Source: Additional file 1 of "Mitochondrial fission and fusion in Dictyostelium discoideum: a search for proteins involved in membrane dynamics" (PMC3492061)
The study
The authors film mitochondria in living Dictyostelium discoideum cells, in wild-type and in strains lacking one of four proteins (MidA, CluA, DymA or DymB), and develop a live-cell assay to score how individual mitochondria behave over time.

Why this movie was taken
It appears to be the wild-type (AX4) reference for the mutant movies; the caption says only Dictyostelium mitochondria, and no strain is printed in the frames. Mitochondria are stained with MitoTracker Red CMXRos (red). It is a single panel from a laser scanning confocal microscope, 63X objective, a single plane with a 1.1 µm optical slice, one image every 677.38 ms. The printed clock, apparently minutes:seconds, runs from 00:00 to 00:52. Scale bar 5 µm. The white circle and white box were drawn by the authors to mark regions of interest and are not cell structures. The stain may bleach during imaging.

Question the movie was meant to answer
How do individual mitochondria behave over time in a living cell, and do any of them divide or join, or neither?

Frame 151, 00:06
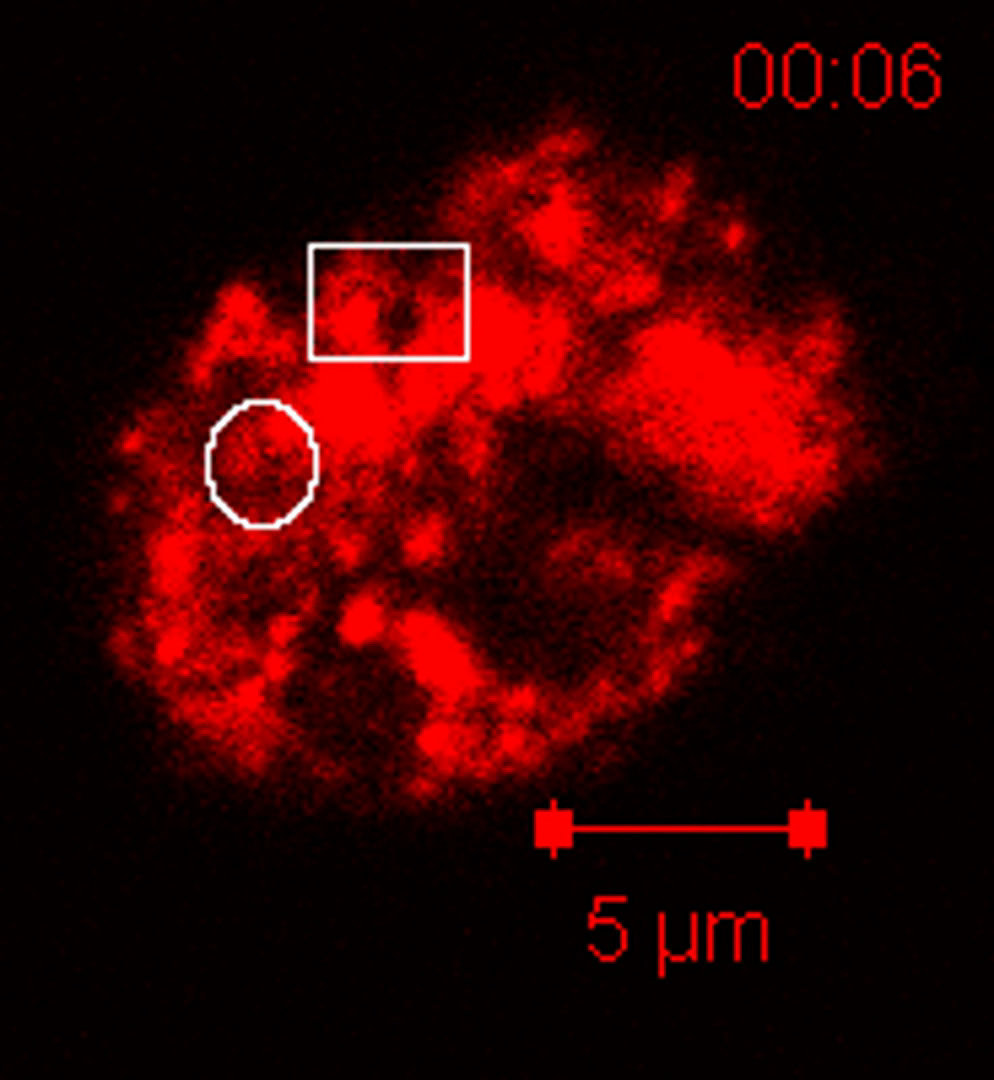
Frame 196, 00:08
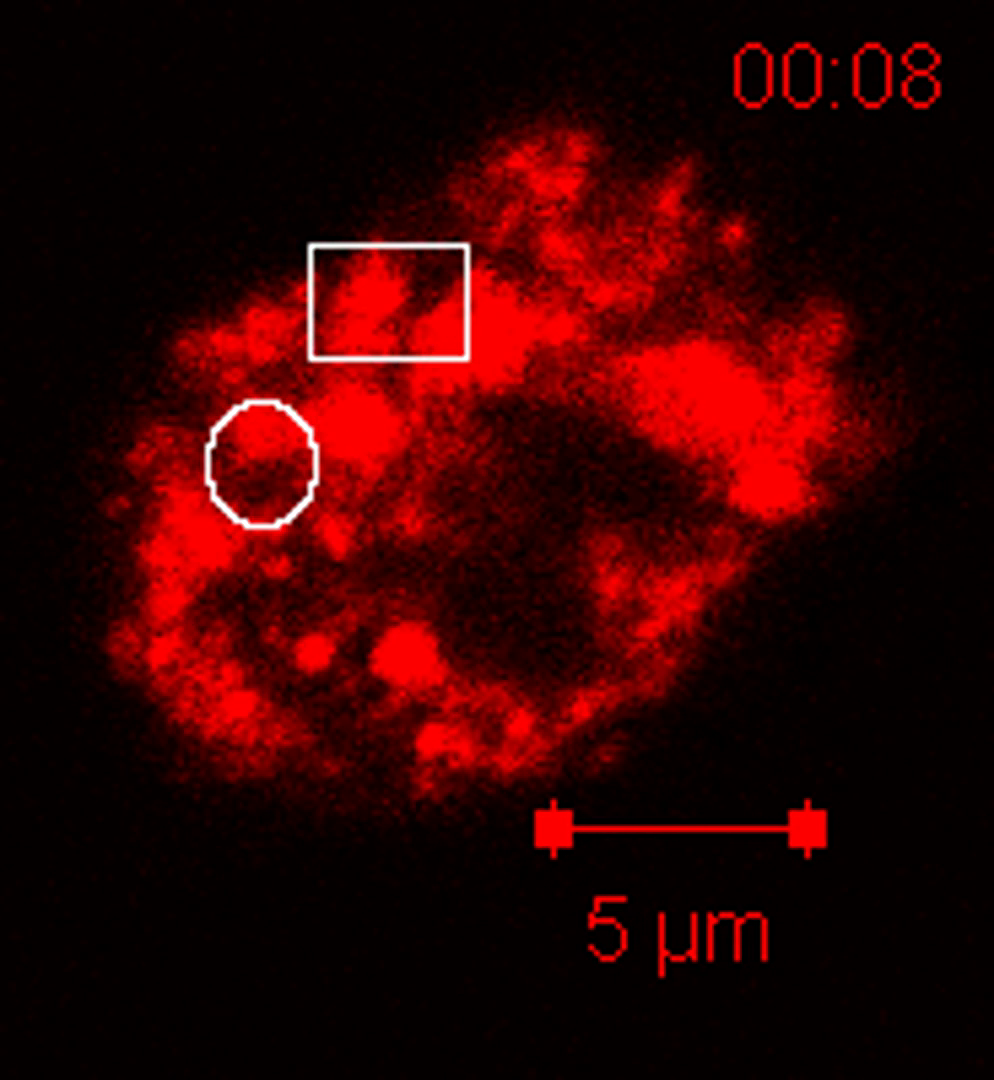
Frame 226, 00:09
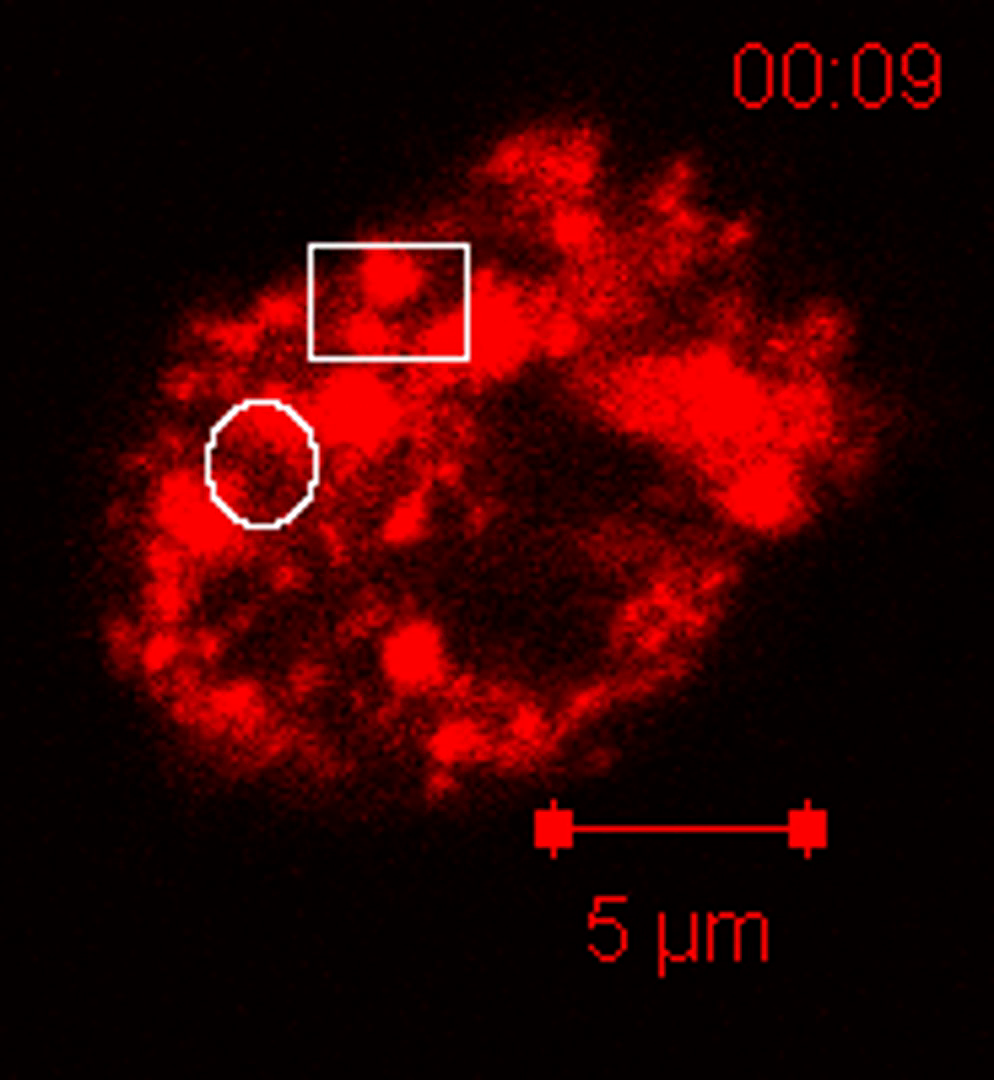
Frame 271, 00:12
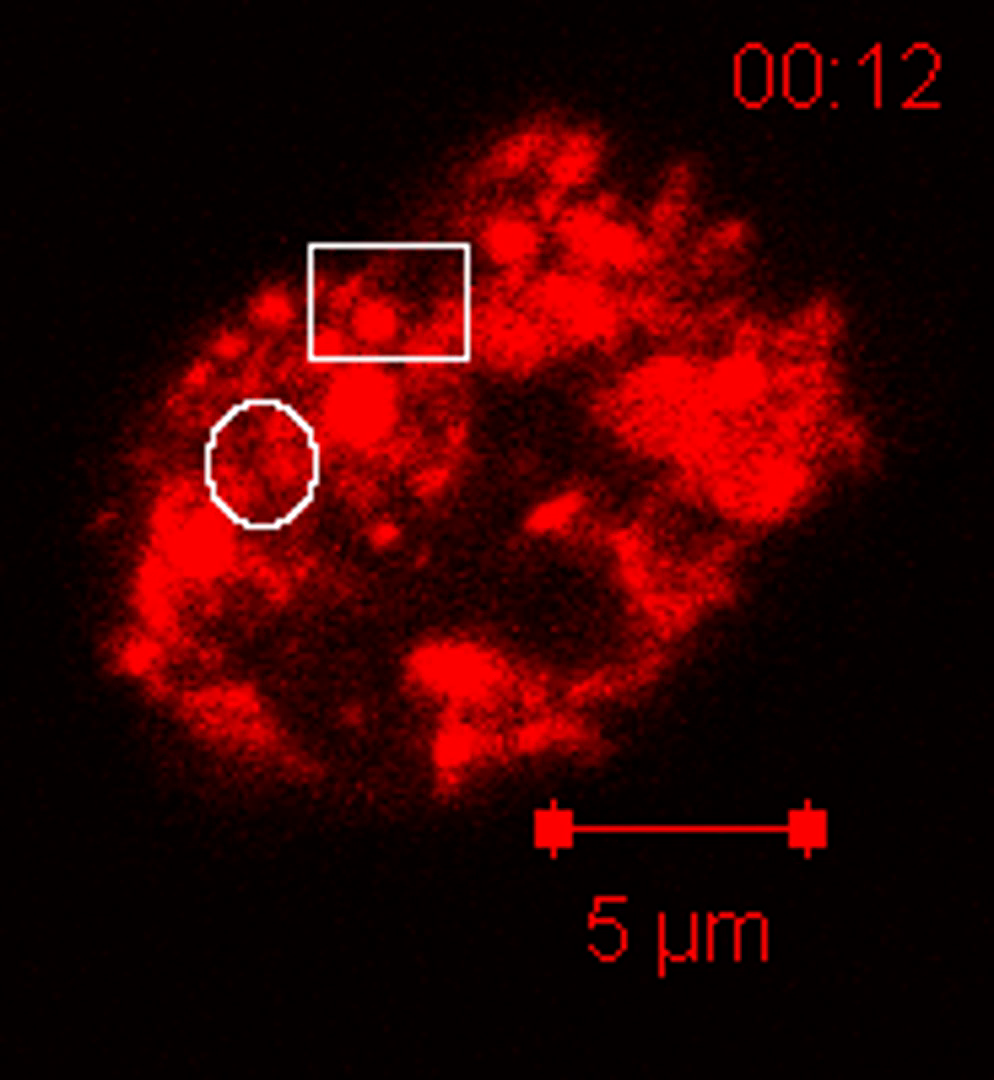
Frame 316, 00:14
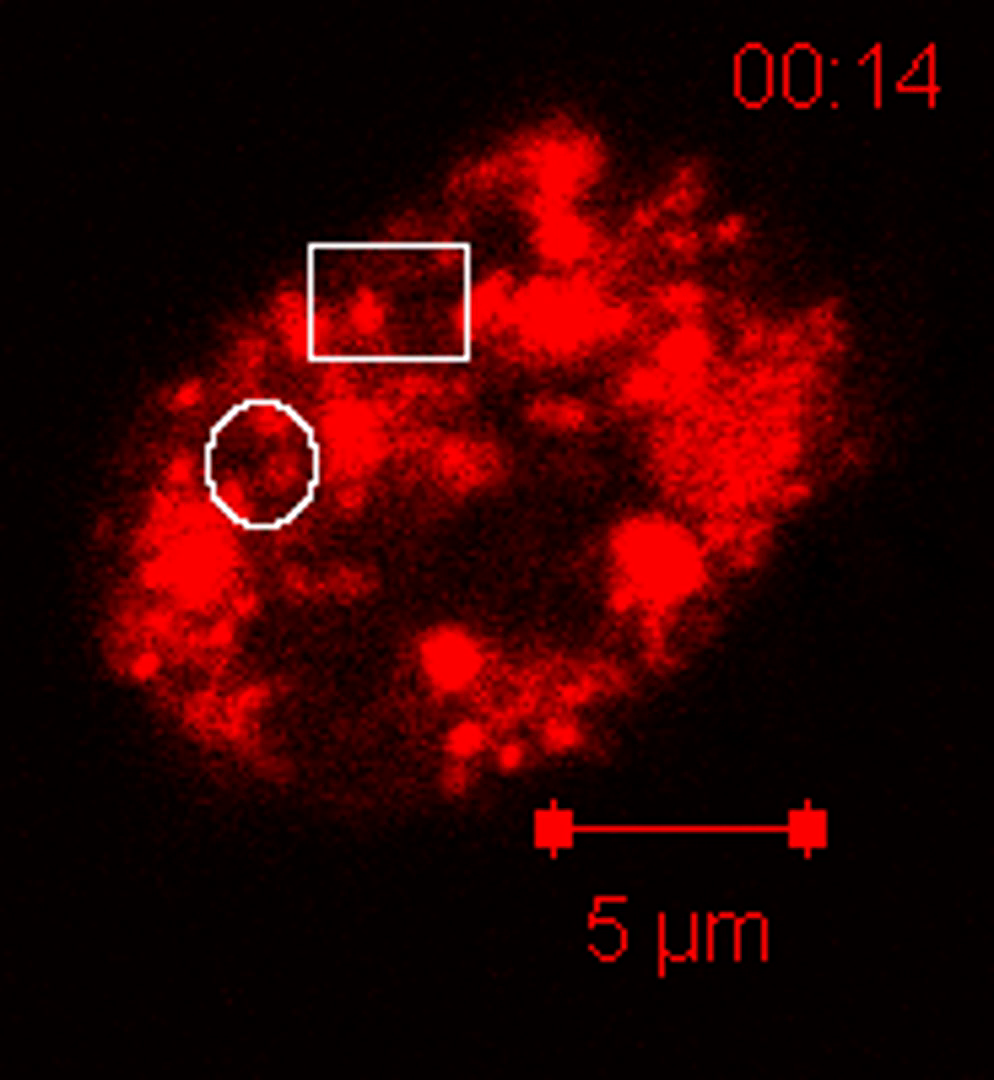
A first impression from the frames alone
One mitochondrion narrows to a waist and becomes two that keep moving apart. Seen: a single irregular mass at 00:08 becomes a round upper body and a smaller lower body at 00:09. Both are distinct at 00:10. The notes measure a waist of about 0.7 µm, conserved stain, and centre distance growing from about 1.2 to 1.9 µm. Inference: this is the movie's best fission, because a narrowing precedes the gap and the pair does not rejoin. Two overlapping neighbours sliding apart remain possible, since only one scan catches the waist and the stain is saturated.

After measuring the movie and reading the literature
Mass separates into two; division not proven
In one amoeba, one bright mitochondrial lump separates into two bodies that move apart; the authors already marked this same event as a division, but the clipped, crowded, single-plane video cannot tell a division from two neighbours parting.

Dictyostelium mitochondria are small round bodies packed in clusters, so a division must be told apart from two neighbours letting go. The decisive tests (unsaturated data, a z-stack, a photoactivated label) cannot be run on this video, and the one test available, conserved stain, was not met.

The evidence is one event in one cell. The separation is real. At 8.8 s one indented mass stands in the authors' box; at 9.5 s there is a round upper and a smaller lower body, and their centres lie 1.22, 1.52 and 1.94 um apart over three successive scans, with drift of at most 0.04 um per scan. The upper body then joins the crowd in the segmentation, so its later path is inferred.

Three features behind the fission reading are weak. The parent is a lobe of the crowd from 3.4 to 8.1 s and freestanding in one scan only. The waist is a dip from about 254 to 243 in clipped pixels. Signal in the region rises about 18-20% from 7.4 to 9.5 s while the cell dims, and the segmented pair loses about 29% from 8.8 to 10.2 s. Clipping could cause part of this, so it neither proves nor refutes fission.

Can non-dividing bodies imitate it? Overlaying the movie on time-shifted copies (21 shifts) gives pairs that cannot have divided. Stay-and-part splits averaged 1.4, 1.2 and 2.0 per 80 scans at thresholds 210, 220 and 230, against 5, 5 and 2 in the real movie. Imitations happen, but the real count is above their average at two of three thresholds. That counts against a pure overlap account, and I lowered its weight. The overlay is rough because it changes crowding.

In the other movies, 4 of 4 boxed events show two bodies, 2 of 4 open a clear gap, and only 1 of 4, in cluA-, starts as a compact isolated mass with little clipping. That is a cleaner candidate division than this one. In dymA- two peaks are already present at the start.

The source paper reports this event: the legend of the movie marks a fission in the box at 8-10 seconds. Its rates and its three-plane check are pooled and do not test this event. Later Dictyostelium papers score by eye in a similar way; HeLa work used photoactivated label and 3D data to check events.

True fission is about 50% likely. The finding is already in the paper; only a caution is added.

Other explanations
1. True fission, about 50%. For: one mass, then two that part; real splits above the average surrogate at 210 and 220. Against: parent not isolated before 8.8 s; clipped; stain not shown conserved.
2. Touching or overlapping neighbours parting, about 38%. For: cluster-attached lobe; 1.1 um slice against 0.8-1.1 um bodies; non-dividing overlays produce such splits. In dymA- the box holds two peaks at 0.0 s before they join and part, and the authors note a fusion there first. Against: surrogate average is below the real count at 210 and 220.
3. A body entering focus, about 12%. For: region signal rises about 18-20% from 7.4 to 9.5 s as the cell dims. Against: clipping can mimic this; authors' pooled 3-plane z-stack check argues against it in general, though not for this event.
4. Drift or repeated frames: rejected.

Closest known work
Nearest: PMC3492061 (opened, source): same movie, box, time and event, called fission. Nothing is left as new except the measured caution.
PMC4801864 (passages opened): 677.38 ms single-plane Dictyostelium assay, fission scored as one visible organelle splitting; differs by cytoskeletal drugs.
PMC7016976 (passages opened): Dictyostelium, visual scoring, FszB-GFP at 90% of fissions.
PMC13585573 (passages opened): Dictyostelium FszA/FszB overexpression; discusses rates different from the 2012 paper.
PMC3359327 (passages opened): HeLa/MEF, checks events with photoactivated GFP and 3D reconstruction, which is absent here.
PMC3986258 (passages opened): U2OS, images the thin periphery because mitochondria stack along z elsewhere; same overlap concern.

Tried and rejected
Corrections to my first version: I had said only the dymA- pair parts; re-measurement shows the cluA- pair also parts by 54.8 s. I had said the detector finds the event only at threshold 220; it finds it at 210-230. I had weighed four surrogate shifts against fission; 21 shifts weaken that. 
Stain conservation: defeated by clipping and neighbours. Time reversal: 9 forward and 6 reversed splits at 220, which cannot separate overlap from balanced fission and fusion. Plain threshold splitting: 30 splits and 27 merges in the first 20 intervals, a measure of segmentation churn, not of fission. Spot linking: median step 0.18 um, but links were capped at 0.6 um and 39% of tracks last one scan, so it is not evidence about the upper body's speed or identity.

